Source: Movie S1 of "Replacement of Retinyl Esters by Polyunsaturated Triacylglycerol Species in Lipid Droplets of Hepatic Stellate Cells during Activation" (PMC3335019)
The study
The authors isolate hepatic stellate cells from livers of adult male Wistar rats and culture them. Isolation and plating induce changes resembling activation in injured liver, in which these cells turn into myofibroblasts. The authors study the cells' lipid droplets (stores of neutral lipid) during this process, using microscopy, Raman microspectroscopy and mass spectrometry.

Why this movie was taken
To follow droplets in live cells, as a complement to fixed time points. It shows a typical stellate cell, with no drug treatment mentioned for this movie. It is a single greyscale panel that looks like transmitted light; no fluorescent marker is stated or apparent. Imaging was on a confocal system with temperature and CO2 control, from 72 h to 84 h after plating, stated as one frame every 30 min. The file has 30 frames, more than the 25 expected for 12 h, so the exact time of each frame is uncertain. No clock, labels or scale bar are visible in the frames supplied.

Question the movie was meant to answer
Do the lipid droplets change position within the cell over this period, and if so, how, and does the cell's shape change?

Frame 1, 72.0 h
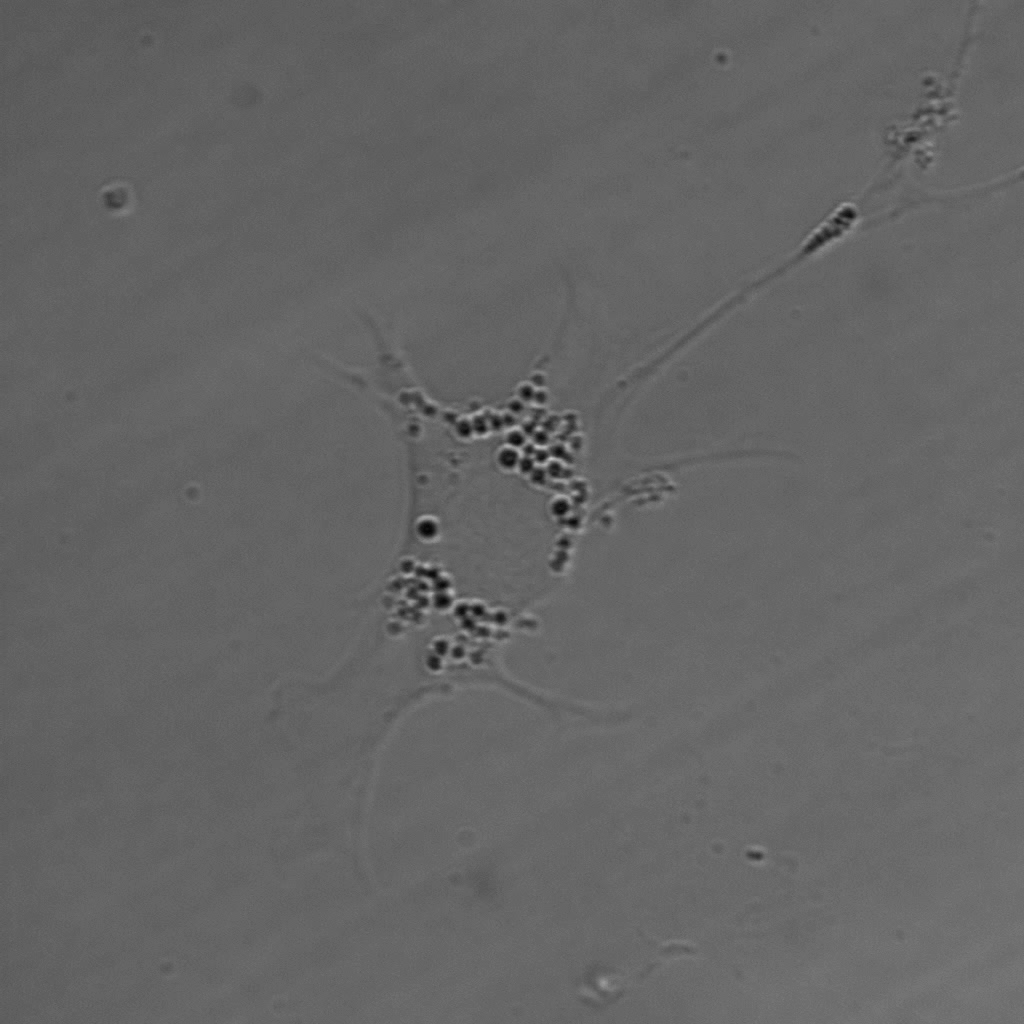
This is a hepatic stellate cell, the liver's pericyte-like cell and main vitamin A store. In healthy liver, these cells hold retinyl esters together with triacylglycerols and cholesteryl esters in lipid droplets, and their long processes embrace the sinusoids. Injury, or plating on stiff plastic, drives them toward a contractile, matrix-producing myofibroblast, and they typically lose their droplets along the way. In other cells, droplets are moved by motors on microtubules and confined by the surrounding cytoskeleton. The movie asks whether droplets are relocated as this remodelling proceeds, and whether cell shape changes with them.

At three days the cell appears to be at an intermediate stage: it still carries many droplets, which stand out because lipid refracts light more than cytoplasm, yet it has spread thinly and sends out several tapering processes. Most droplets crowd around a smooth, droplet-free area that is probably the nucleus, in two main groups on opposite sides, and they vary in size. A small cluster already lies beside one process. Farther out, a tightly packed file of droplets swells a long, branching process, with another group beyond it. That process fades where it meets thin cytoplasm near this cell's body, so it may be an extension of this cell or of a neighbour reaching toward it. One frame cannot settle this, or show whether the droplets are travelling outward, returning or stationary.

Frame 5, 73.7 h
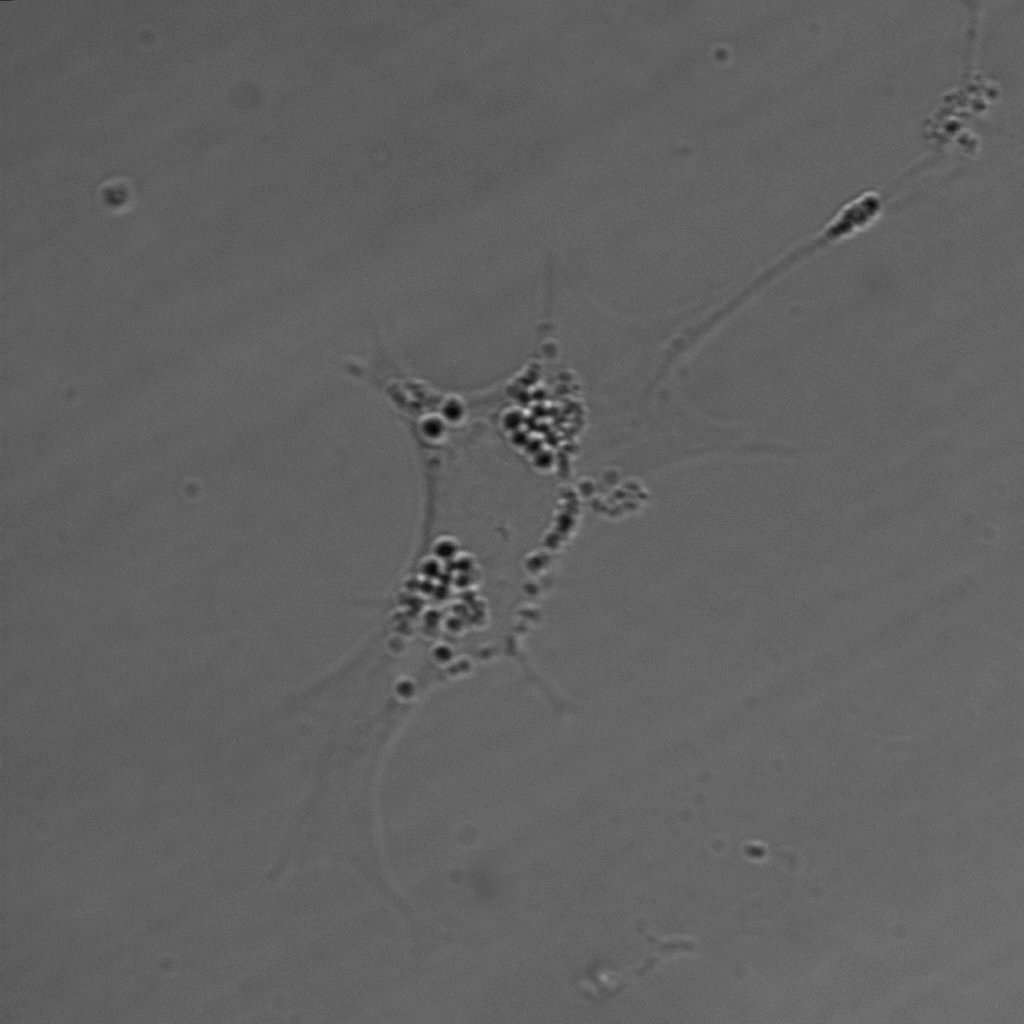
Within about two hours the cell re-sorts its droplets, and they move in different directions. The large droplet lying alone by the nucleus joins the cluster on its side by 72.4 h, and the two neighbouring groups there then pack into one. The opposite cluster also compacts, while two large droplets separate from it toward a corner process and others string out along the cell margin, almost linking the clusters. The small group beside a process draws back toward the body. Such mixed directions argue against simple drift and suit motor transport plus cytoskeletal squeezing, though half-hourly sampling cannot separate them.

The cell's outline is remodelled as well: one process shortens while a neighbouring one lengthens with a thin, broad sheet of cytoplasm. The far droplet file and the group beyond shift outward, along with the base of their process. This fits a neighbour's tail moving away, but a stretching process of this cell remains possible. Nothing shows clear droplet loss or fusion.

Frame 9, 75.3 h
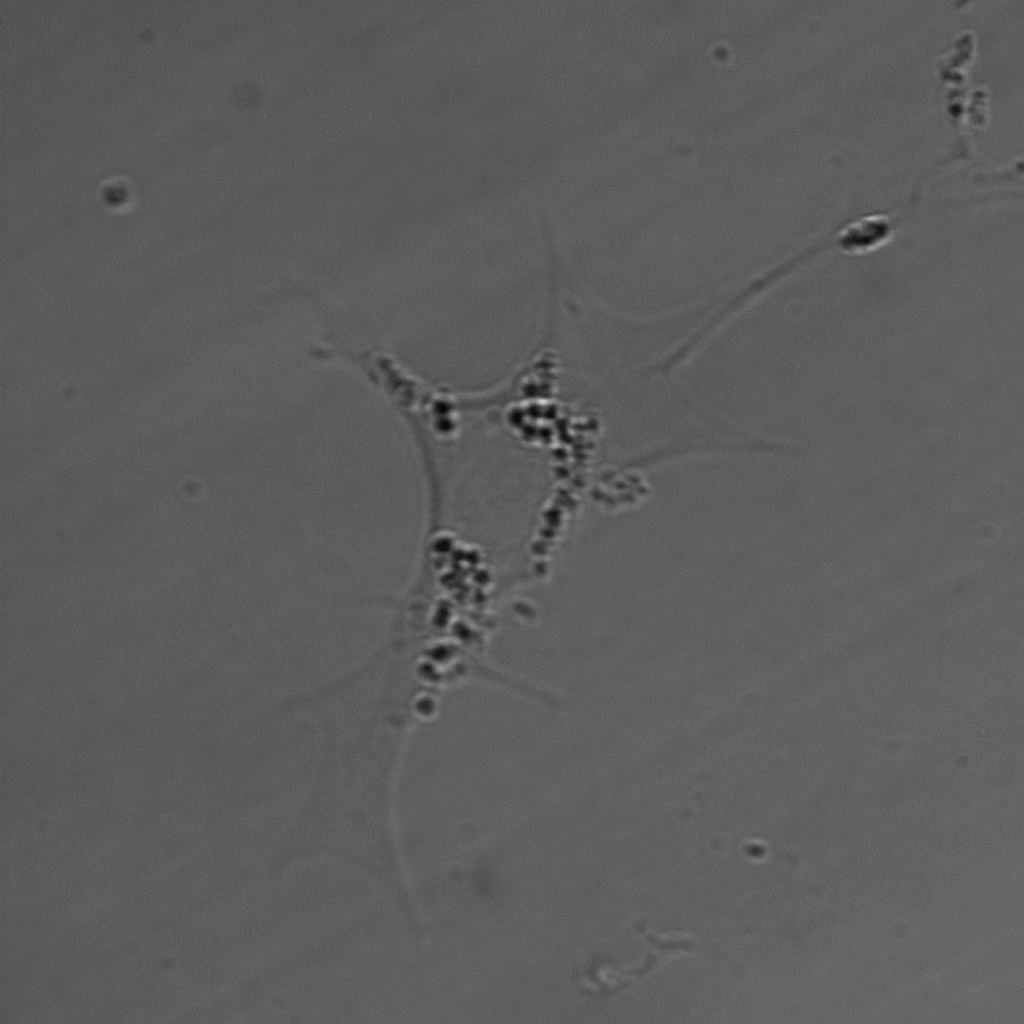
The cell is drawing in one side of its body, and its droplets rearrange with that contour. The margin between the two main clusters pulls inward, along with the base of a thin process there, and the droplet string that nearly bridged them parts. Its upper droplets join a chain descending from the cluster above, while most of the lower ones draw in toward the opposite cluster. From 74.5 h the rounded upper cluster opens into a band around the probable nucleus, and the lower one lengthens toward the long process.

This coordination suggests that actomyosin contraction and crowding against the nucleus shape the clusters, probably alongside motor transport. Transport is not uniform: small droplets spread along the extending corner process, the large pair stays at its base, and the group on the opposite side barely moves.

The distant droplet file becomes shorter and plumper, and a new droplet-bearing branch appears beyond it, which favours a separate neighbour, though continuity remains unresolved.

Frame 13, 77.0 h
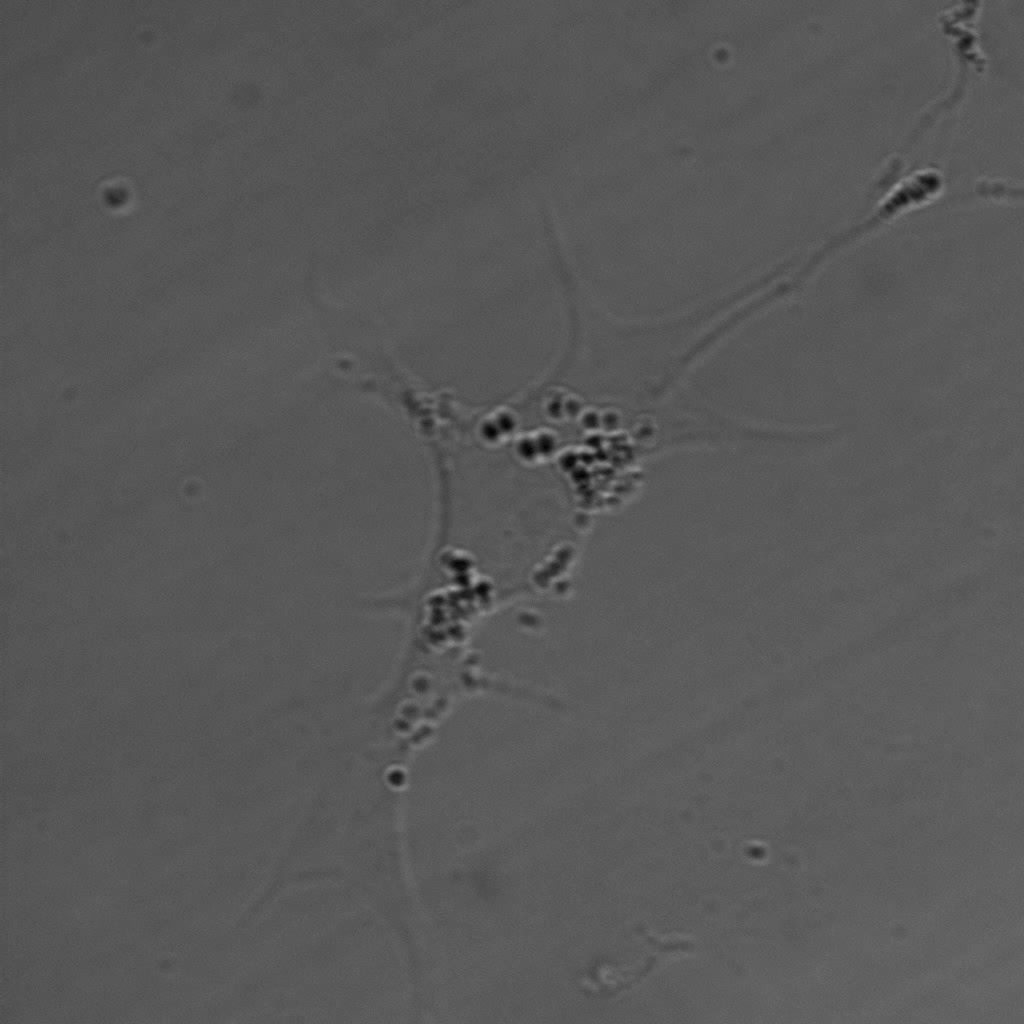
The cell's droplets now move both inward and outward. Next to the probable nucleus, the upper cluster takes in the side group that barely moved before, merging by 76.6 h. The chain below it breaks: its upper droplets join the cluster, while a short segment stays at the cell margin. The large pair leaves its corner toward this cluster, and small droplets in that corner's process gather back near the body. Meanwhile the opposite cluster splits: most droplets pack near the nucleus, but others enter the long process, with one leading outward.

Contraction alone would hardly drive such opposed movements, so microtubule motors probably contribute. One droplet lies alone on the margin between the clusters only at 76.6 h, perhaps caught in a run faster than the sampling, though its origin and destination are unseen.

The distant file, after little movement, advances outward from about 76.1 h and lengthens, trailing a stretched tail. This strengthens the case for a migrating neighbour. The main cell's outline changes less than its droplets.

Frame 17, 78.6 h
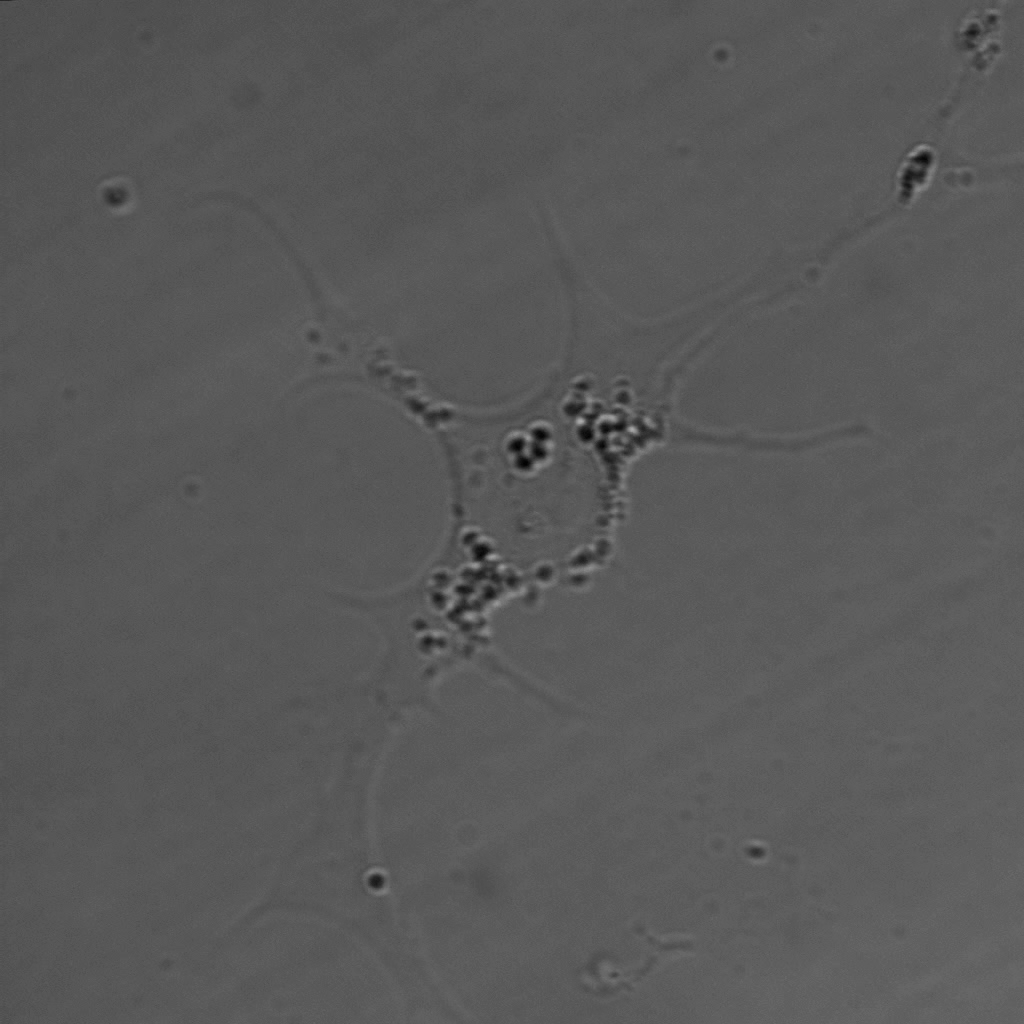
The cell keeps sorting its droplets, and opposite movements now occur within one process. In the long process the leading droplet travels steadily outward from about 77.4 h, while those behind it return to the body by 78.6 h. Drift or a single contraction can hardly explain this, so motors probably act on individual droplets.

Four large droplets, the pair from the corner and a second pair that separates from the tip of the upper cluster, meet beside or over the probable nucleus by 77.8 h. The corner pair thus never reaches that cluster. The four stay distinct, so they gather without visible fusion. The upper cluster shifts toward a process base and strings small droplets along the margin, relinking the two main clusters by 78.6 h.

One corner process lengthens markedly and droplets re-enter it, while the margins between processes become deeply concave, probably from actomyosin tension between adhesions. The distant file compacts with little further advance, so the supposed neighbour has slowed.

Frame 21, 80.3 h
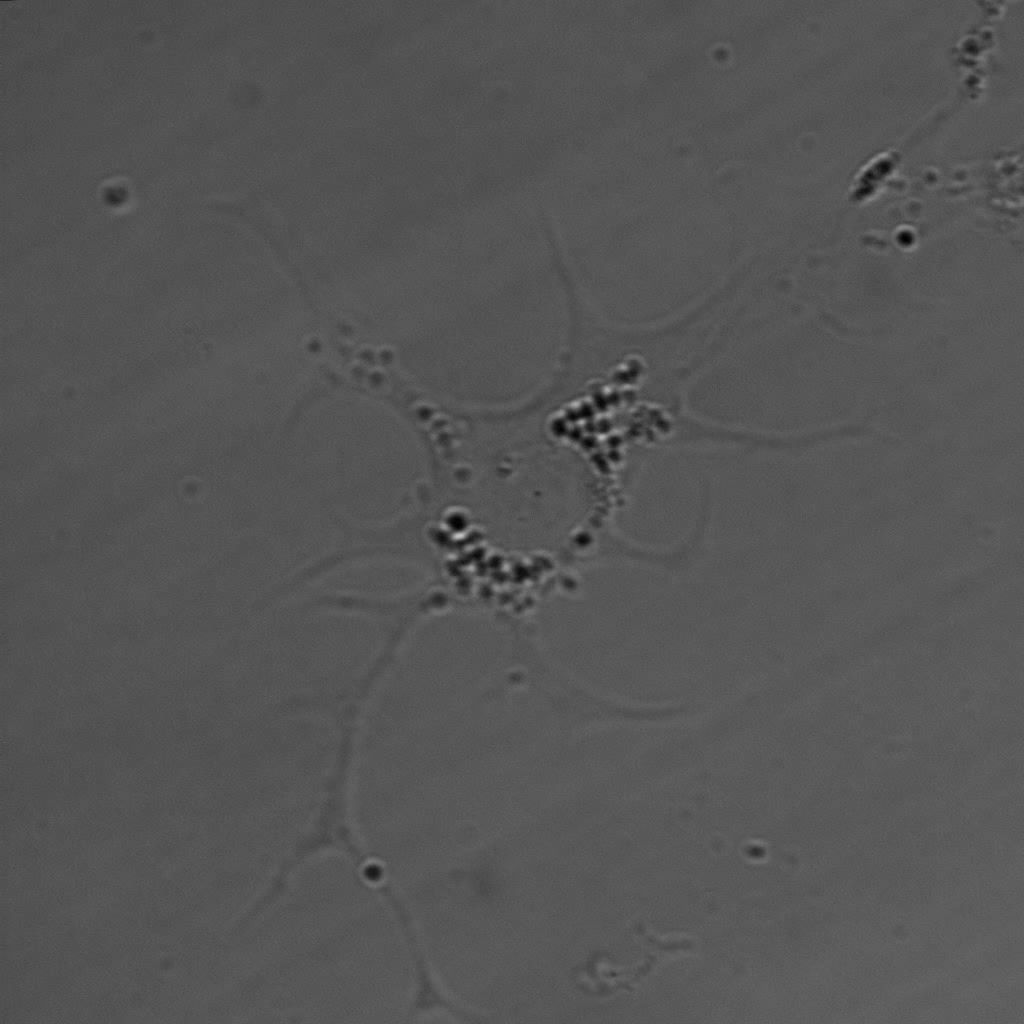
The cell breaks up its gathered group of four droplets and pulls both main clusters tightly against the probable nucleus. The four large droplets line up by 79.0 h, then three join the upper cluster by 79.4 h. The fourth stays alone through 79.9 h. By 80.3 h it has most simply joined the upper cluster, whose tip now reaches almost the same place; the similar large droplet on the opposite cluster was already there at 79.9 h, so a crossing need not be invoked. Several droplets from the upper cluster stray toward a process and mostly return, while the lower cluster stretches toward the long process, then withdraws into a crescent.

The leading droplet in that process turns back after 79.4 h. By 79.9 h it has retreated about a third of the distance it had travelled outward since 77.0 h, its largest step between frames so far, while the branch point beside it hardly moves. Such a reversal suits opposing motors better than the process carrying its droplet along, although tension in the narrowing process may still contribute.

Meanwhile the cell sends new thin processes from both flanks, so retraction and protrusion coexist. The distant file now moves back toward this cell as more droplet-bearing cytoplasm arrives beside it, so the supposed neighbour is no longer departing.

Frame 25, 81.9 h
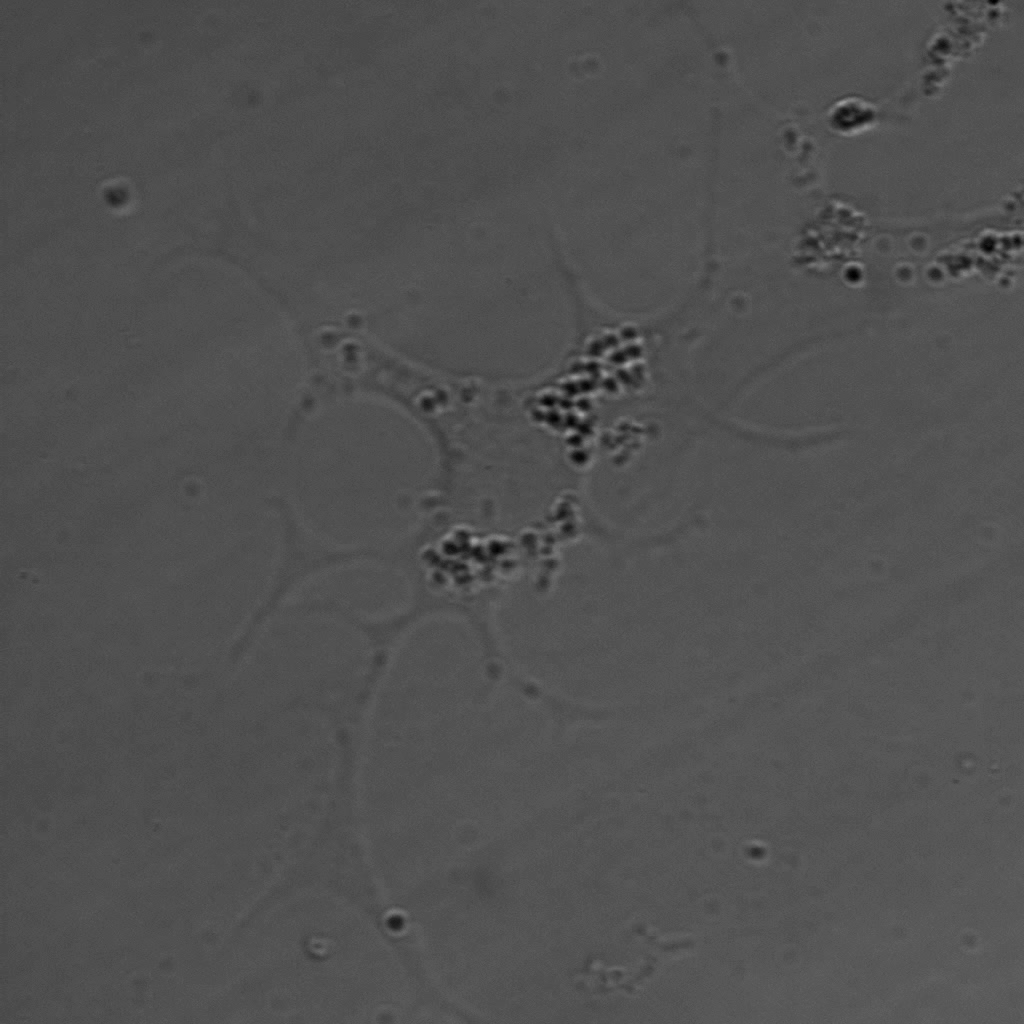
The cell now passes droplets along its margins, around the probable nucleus, on both flanks. On the flank near the corner process, a file of droplets reaches down to the lower cluster at 80.7 h, and a large droplet from that cluster lies higher up the flank before returning by 81.1 h. The file then shifts onto the upper margin and strings out to the upper cluster by 81.5 h; by 81.9 h that string has thinned and more droplets lie at the corner. Marginal droplets thus approach first one store, then the other, so exchange is possible but not shown. On the opposite flank the linking chain breaks, and the lower cluster ends with a short arm, probably built partly from its droplets. The upper cluster stretches toward a process base, while a patch of very fine droplets, or perhaps other vesicles, separates beside it from 81.1 h.

The flank carrying the corner process bows inward into a deep arc, probably under actomyosin tension, which may have displaced droplets there. In the long process the leading droplet resumes its outward travel, then slows, so its earlier reversal was only temporary.

The neighbouring file swings sideways and rounds up as more droplet-rich cytoplasm advances toward this cell, supporting at least one motile neighbour.

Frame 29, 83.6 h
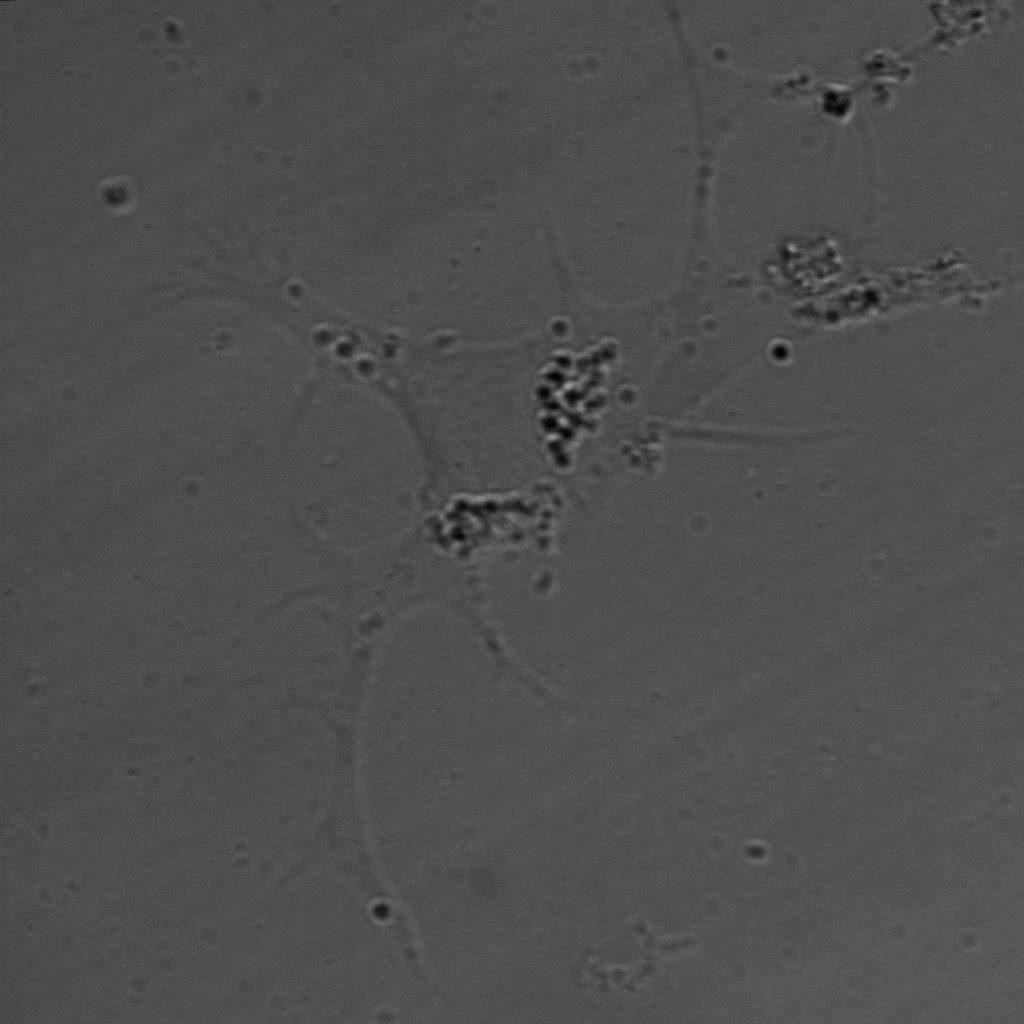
The cell briefly rejoins its two main droplet stores, then separates them. By 82.3 h the upper cluster sends droplets down the margin to meet the lower cluster's arm, but this chain breaks by 82.8 h; the upper cluster then compacts and most of the arm folds into a block beside the probable nucleus. Any exchange between them cannot be established.

Droplets on the upper margin return to the corner, one entering its process, whose end now fans out. The long process's leading droplet runs outward to 82.3 h, then backs up past its starting point. Such repeated reversals favour opposing motors over steady export.

Several side processes shorten or fade, while the one facing the neighbour thickens and carries small droplets, and a curved process straightens, probably under tension. The original distant file comes no nearer, but a second file of droplets, a rounded patch of fine ones and a lone large droplet keep approaching, the last apparently along a thin process of uncertain ownership. Over the movie, droplets mostly redistribute, without clear depletion, as cell shape changes.

